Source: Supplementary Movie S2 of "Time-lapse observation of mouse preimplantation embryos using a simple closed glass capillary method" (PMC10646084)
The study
The authors seal mouse zygotes in glass capillaries with CO2-equilibrated medium, warm them on a microscope thermoplate without a CO2 incubator, and test whether this can be used for time-lapse observation, in comparison with a dedicated live-cell imaging machine (CV1000).

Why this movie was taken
It is an example of the capillary method. The movie has no descriptive caption; the two capillaries in view match this method rather than the CV1000. ICR mouse embryos from in vitro fertilization, enclosed at the one-cell stage, lie in two horizontal capillaries (upper and lower) in one field. The capillaries are submerged in oil in a dish on a 38 °C thermoplate; air bubbles were placed beside the embryos inside each capillary. Stereomicroscope with ordinary transmitted light, no fluorescent marker; the light is on for only 1 min per shot. Images were taken every 30 min for up to 4 or 5 days; no clock or scale bar is visible. The capillary type chosen has an inner diameter of 1.05 mm.

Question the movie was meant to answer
Can embryos in sealed capillaries be followed over days, and how do their appearance, size and position change, if at all?

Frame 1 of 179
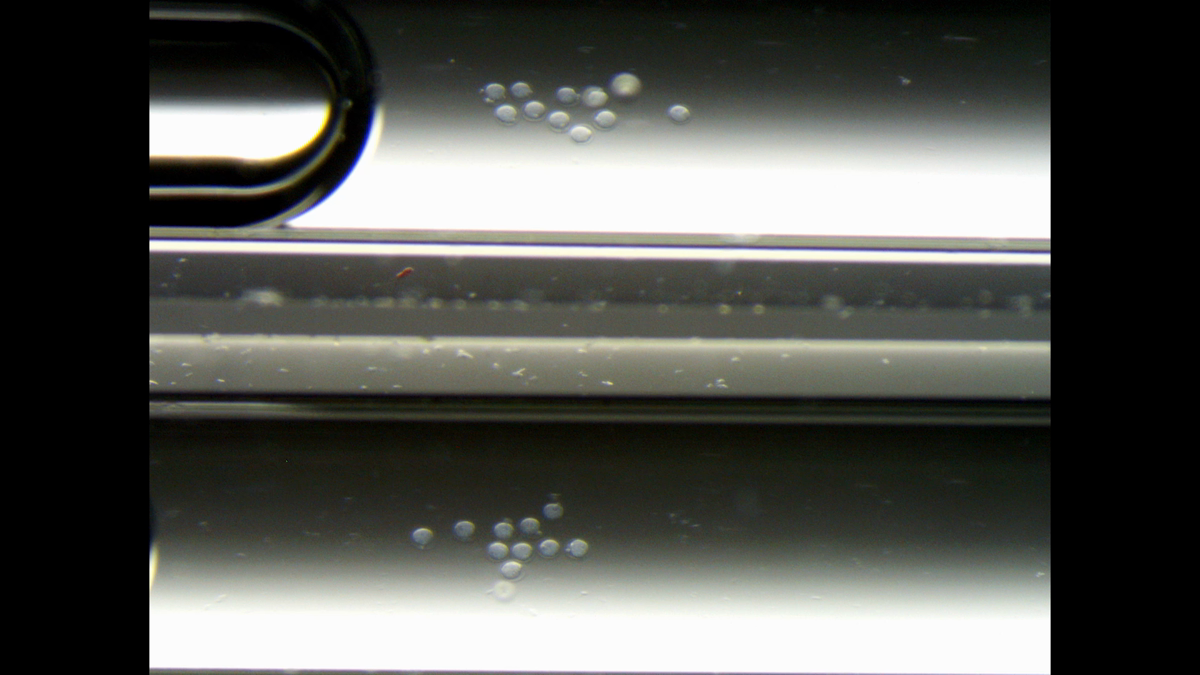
Each small sphere is a mouse zygote, a fertilized egg inside its zona pellucida, and ten can be resolved clearly in each of the two sealed capillaries. From other work, a zygote at this stage carries separate maternal and paternal pronuclei and runs largely on maternal mRNA and protein. It divides first at roughly a day, activates most of its own genome at the two-cell stage, compacts at the eight-cell stage, and then pumps in fluid to form a blastocyst that expands and can hatch. Early cleavage divides the cytoplasm without growth, so overall size should hold steady until the cavity forms.

The embryos depend on the enclosed medium for pyruvate, lactate and bicarbonate-buffered pH. With no incubator, the sealed glass must retain the CO2, and the thermoplate supplies the warmth. The experiment tests whether that closed environment sustains development for days.

At present the embryos look undivided: most show a single smooth, rounded cell body within a thin rim, probably the zona, consistent with enclosure at the one-cell stage. Pronuclei cannot be resolved; small knobs beside some cells could be polar bodies. The embryos rest loosely grouped and unattached near the air bubble. A larger, hazier sphere and a blurred body beside it in the upper group, and a pale ring-like body at the edge of the lower group, show no clear zona. They may be out-of-focus eggs or droplets, so they cannot yet be counted as embryos.

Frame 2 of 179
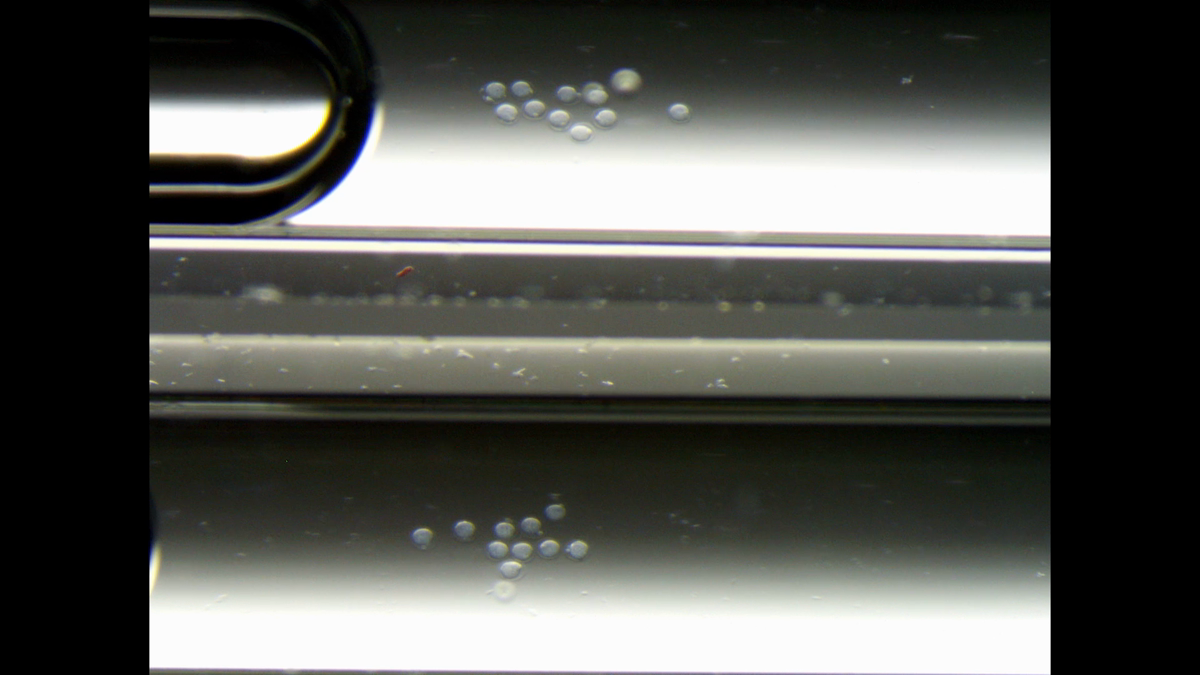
The embryos remain at the one-cell stage, with no cleavage furrow or change in size over this interval of about 30 min. That fits a zygote's slow first cell cycle: in other work, mouse pronuclei spend many hours replicating DNA and moving together before mitosis, so most of the activity now is probably internal and too fine to resolve here.

In the upper group, the blurred body beside the large out-of-focus sphere now shows two overlapping outlines. The nearer one is a zygote; the dimmer one behind it, like the large sphere, lies at another depth and could be an egg or a droplet. They have shifted slightly apart rather than divided, because each outline is about the size of a whole embryo and division would split one cell inside a single zona. The other embryos keep their places to within a small drift, as expected for unattached, non-motile cells resting in still medium. Intact outlines show no early lysis, but cannot yet show that the sealed medium supports development.

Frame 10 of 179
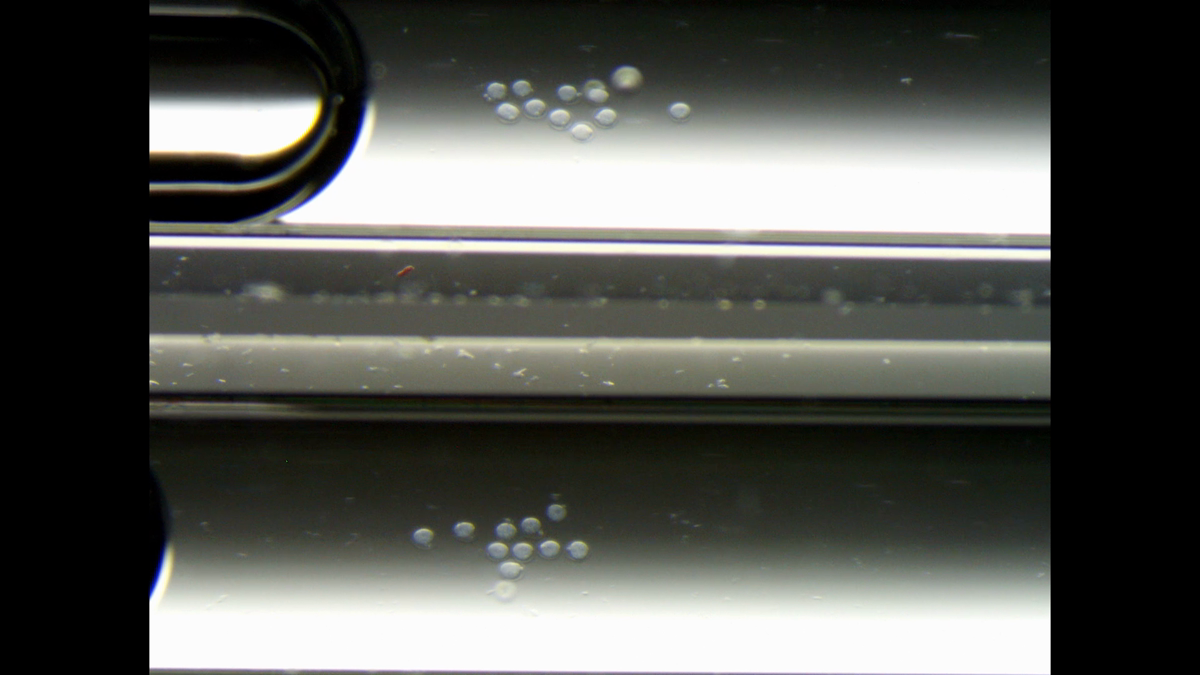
The zygotes remain in their first cell cycle about four hours later. None shows a cleavage furrow or a second cell inside its zona, and their outlines stay round and similar in size. In other work, this period covers pronuclear DNA replication and then G2, running on maternal stores, so an unchanged exterior is expected. The blurred pair in the upper group keeps its two outlines, so it is not one dividing egg; what the rear body is remains open.

The change is in their surroundings: the upper air bubble's end has drawn back slightly from the embryos, while the lower bubble's end has moved a little further into view. Opposite movement argues against a temperature change shared by both capillaries; sliding, pressure or gas exchange within each one could do this. With only one end of each bubble visible, a change in volume cannot be told from sliding. The embryos hardly moved with them, so any flow was too weak to carry them. No embryo has visibly lysed or shrunk, but viability will be tested only by cleavage.

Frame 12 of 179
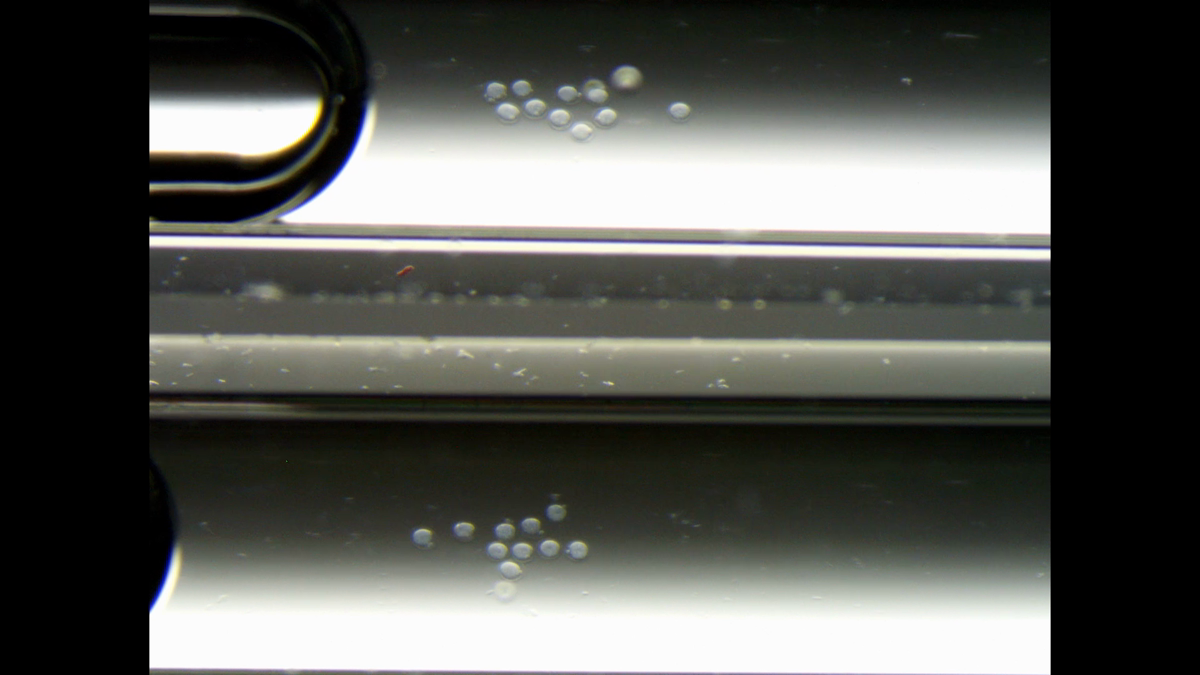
The zygotes are still in their first cell cycle about an hour later, roughly 5.5 hours into the recording. No embryo shows a furrow or two cells inside one zona, and sizes hold steady. A few outlines, such as that of the embryo nearest the lower bubble, look slightly rounder, but this is too small to separate from a slight roll of a loose embryo, so it is not evidence of mitotic rounding. The first cleavage is probably still being prepared inside the cells, out of sight at this resolution.

The lower bubble's end keeps creeping toward its embryos, while the upper one, which retreated over the preceding hours, shows no clear movement within this hour. That still points to separate causes inside each capillary, such as sliding or local gas exchange, rather than a shared temperature change. The lower embryos barely move, so this creep is not visibly disturbing them.

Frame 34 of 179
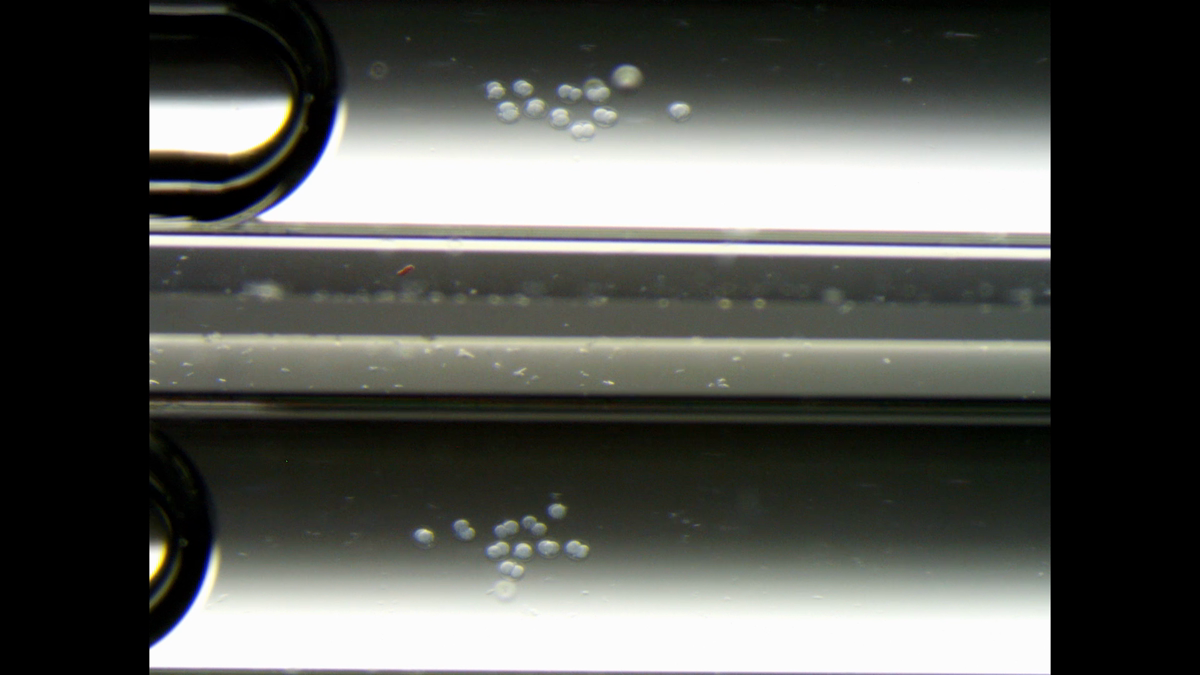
The zygotes have completed their first cleavage in both capillaries, so the sealed medium has supported a full mitosis and cytokinesis. Most embryos now show two smaller, rounded blastomeres side by side where one cell lay before, with no overall growth, since cleavage partitions existing cytoplasm. The first pairs appear at about 7 hours into recording and most embryos have split by about 8.5 hours, while the last, including the lone upper embryo, become two-lobed only at about 10.5 to 12.5. That spread probably reflects differences in fertilization time and cell-cycle length.

The pairs then stay two-celled to about 16.5 hours. In other work, the mouse two-cell stage lasts most of a day, with a long G2 and the main wave of embryonic genome activation, so this pause is not evidence of arrest. A few embryos look almost single because one blastomere lies in front of the other.

The two hazy upper bodies and the pale lower one do not cleave when all their neighbours do, so they are probably not developing embryos: unfertilized or dead eggs, or droplets. The upper bubble retreats slowly while the lower one advances, yet the embryos barely shift.

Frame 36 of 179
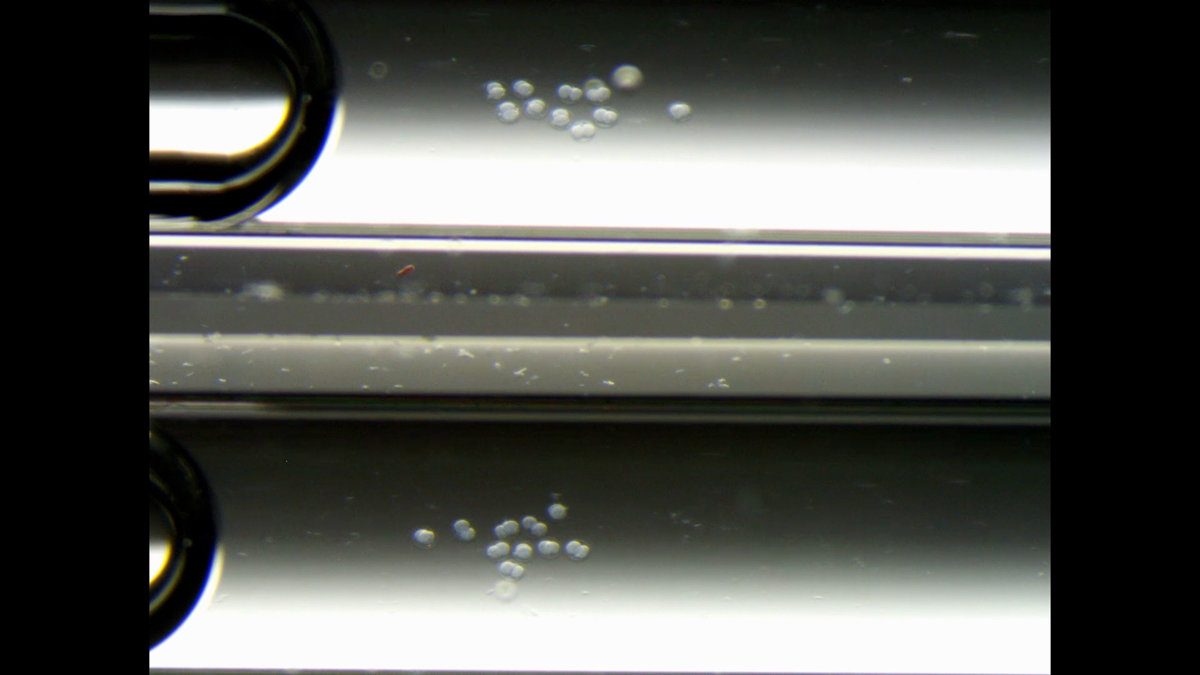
The embryos stay at the two-cell stage about an hour later, roughly 17.5 hours into recording, with no blastomere visibly dividing and no change in size. The earliest pairs divided about 10.5 hours ago, so this is still well within the long two-cell interphase known from other work. The blastomeres are probably replicating DNA or in G2 while embryonic transcription takes over from maternal mRNA, none of which transmitted light can show. Only a second cleavage will tell whether that handover works in the sealed medium.

The embryo nearest the lower bubble, which looks almost single at low magnification, has two unequally exposed lobes, probably blastomeres partly overlapping along the line of sight. That supports viewing angle, rather than failed division, as the reason some embryos look undivided. The lower bubble continues its slight advance, and the embryos keep their places, so this drift is not visibly disturbing them.

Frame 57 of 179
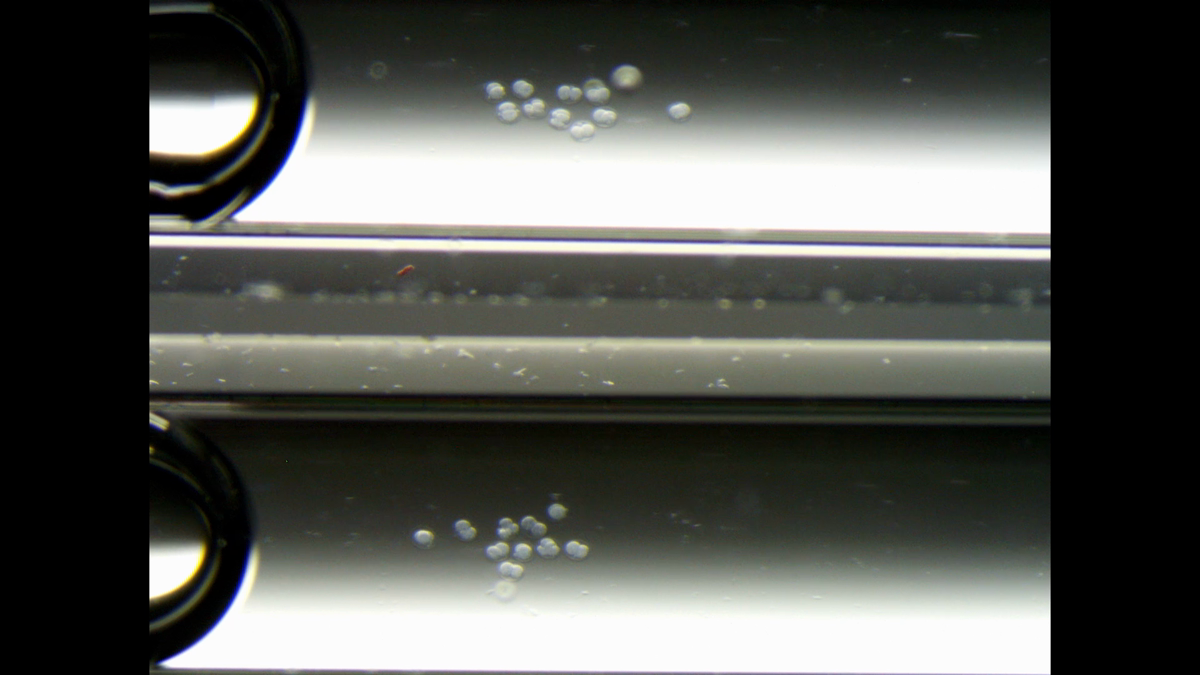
The embryos are beginning their second cleavage at about 26.5 to 28 hours of recording, after most of this interval passed with two-celled outlines. At least two in the middle of the lower group have changed from clear pairs into tighter clusters of three or four smaller lobes, a change that appears only in the last couple of hours. One upper embryo near the group's middle also shows three lobes by 28 hours, and a few others look more lobed, though overlap or rolling could explain those. Many others still show two blastomeres.

The leaders' first cleavages were about 20 hours earlier, which fits the long mouse two-cell stage known from other work. Blastomeres often divide slightly out of step, so three-celled outlines could be real, though a fourth cell could be hidden. Because passing this stage normally requires embryonic transcription, these divisions suggest that genome activation is working in the sealed medium, at least in the leaders. Whole embryos have not enlarged, as expected for cleavage without growth, and they stay in place while the upper bubble retreats and the lower advances.

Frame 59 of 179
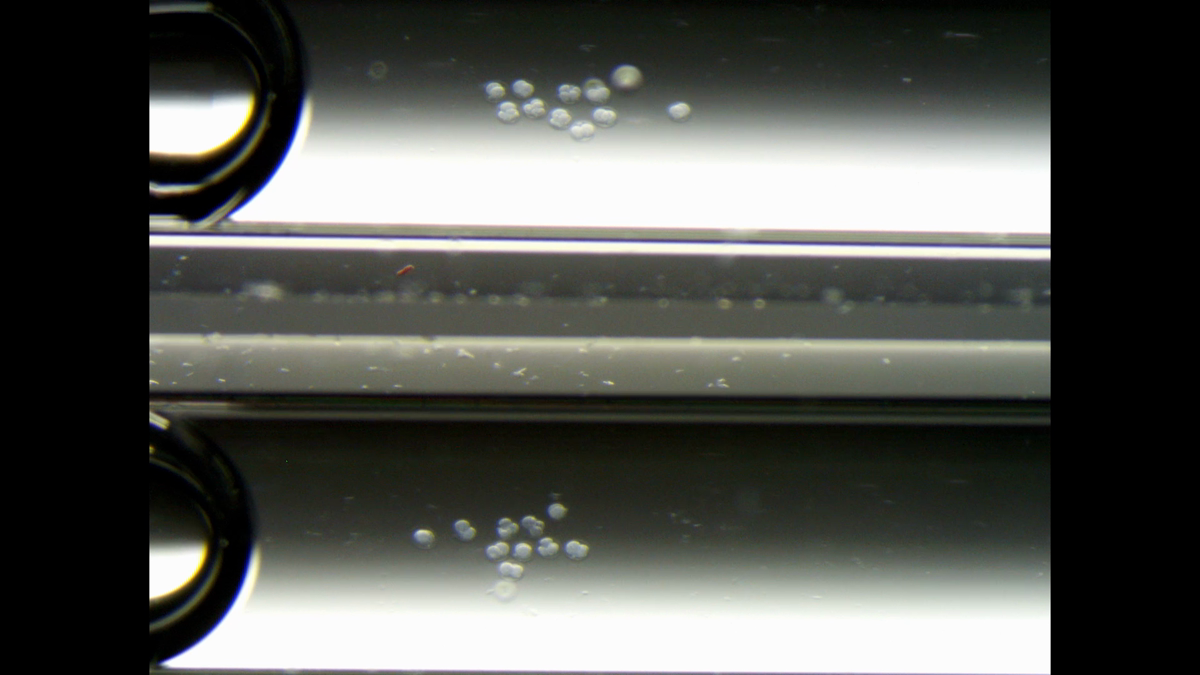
The second cleavage is spreading through both groups at about 29 hours of recording. Within this hour, the embryo in the upper middle of the upper group has gone from a side-by-side pair to a rounder cluster of about four small lobes, and a neighbour below it also looks more finely divided. In the lower group, the pair beside the earlier leaders has become a similar cluster. This strengthens the case that the upper embryos are truly dividing, which overlap or rolling left uncertain before.

The clusters are rounder probably because the two blastomeres divide in different planes, and the zona holds their daughters in a compact, often tetrahedral packing known from other mouse embryos. Several embryos in each capillary still show two blastomeres; given the earlier spread in first cleavage, this is probably staggered timing rather than arrest. Overall embryo size is unchanged, so cytoplasm is still being partitioned without visible growth.

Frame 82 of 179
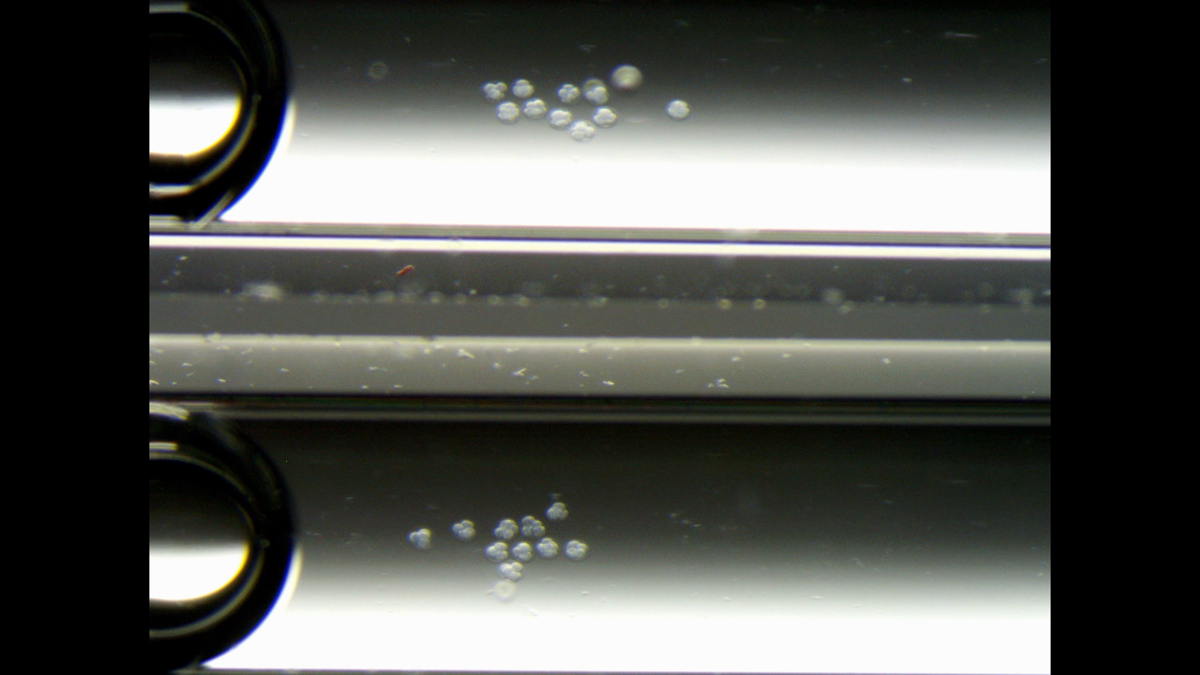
The second cleavage has now reached every clearly resolved embryo in both capillaries by about 40.5 hours, so the laggards were late rather than arrested. The embryo nearest the lower bubble goes from an almost single outline to three visible lobes between about 29 and 31 hours; a fourth blastomere may be hidden. Its neighbour stays a clear pair until about 35 hours and is lobed by 36.5. The last are an embryo in the middle of the lower group, which keeps a pair seen end-on until it splits at about 39 hours, and the leftmost upper embryo, at about 38. A spread of some 12 hours within one medium is probably inherited from differences in earlier cycle timing or competence.

The lone upper embryo has also become multilobed. A few embryos look more finely divided, and the leaders are about 12 hours past their second cleavage, so third cleavage may be starting, but eight cells cannot be counted. Blastomeres remain distinct and rounded, without the smooth outline of compaction, and overall size is unchanged. The pale lower body and the hazy upper ones still show no blastomeres.

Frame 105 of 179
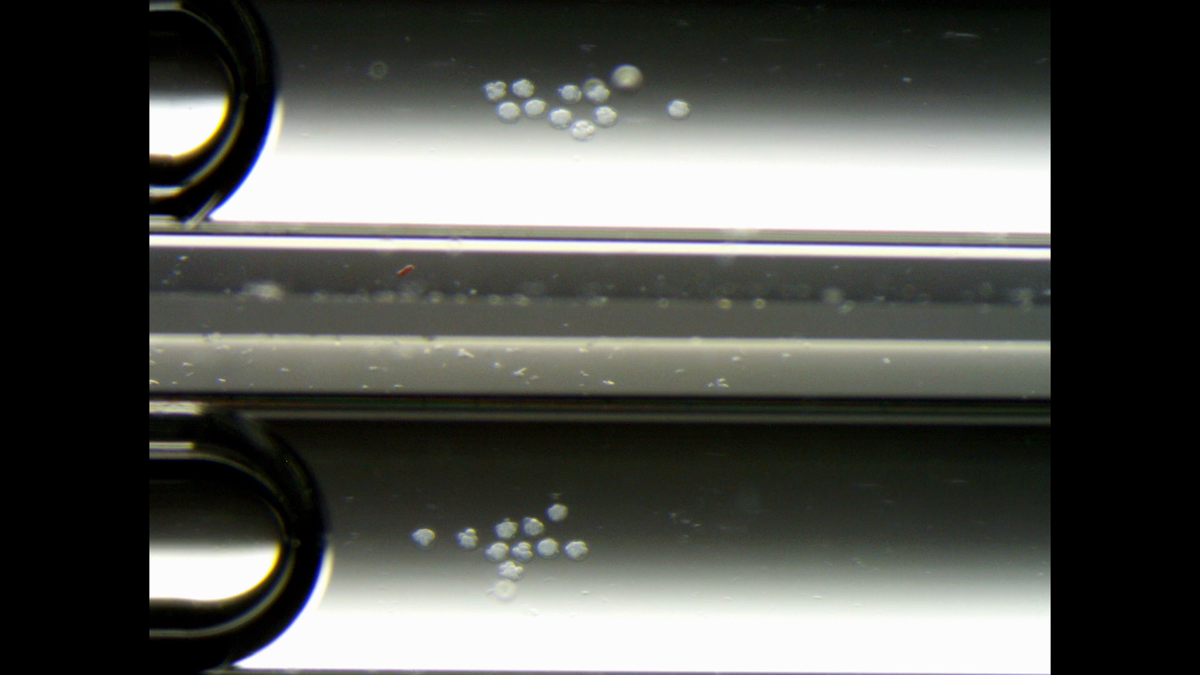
Most embryos are moving from separate blastomeres toward a compacted morula by about 52 hours, with the third cleavage apparently completed in the leaders. The embryo nearest the lower bubble shows the order: its few large lobes become a finer cluster between about 42.5 and 44.5 hours, then its outline smooths from roughly 47 to 50 hours until individual cells barely show. Several upper embryos and one on the right side of the lower group have also become smooth, while others, including that embryo's neighbour, remain knobbly. The two that were last through the second cleavage, one in the middle of the lower group and the leftmost upper one, still show a few large lobes until the very end of the interval, so the stagger persists.

In other mouse embryos, compaction at the eight-cell stage comes from cortical actomyosin tension and E-cadherin adhesion, which flatten blastomeres together, polarise them and prepare the outer layer for epithelial sealing. Here smoothing is the evidence; exact cell counts and junctions cannot be seen. No embryo has clearly enlarged or formed a cavity, so fluid pumping is not yet evident. The pale lower body still shows no blastomeres.

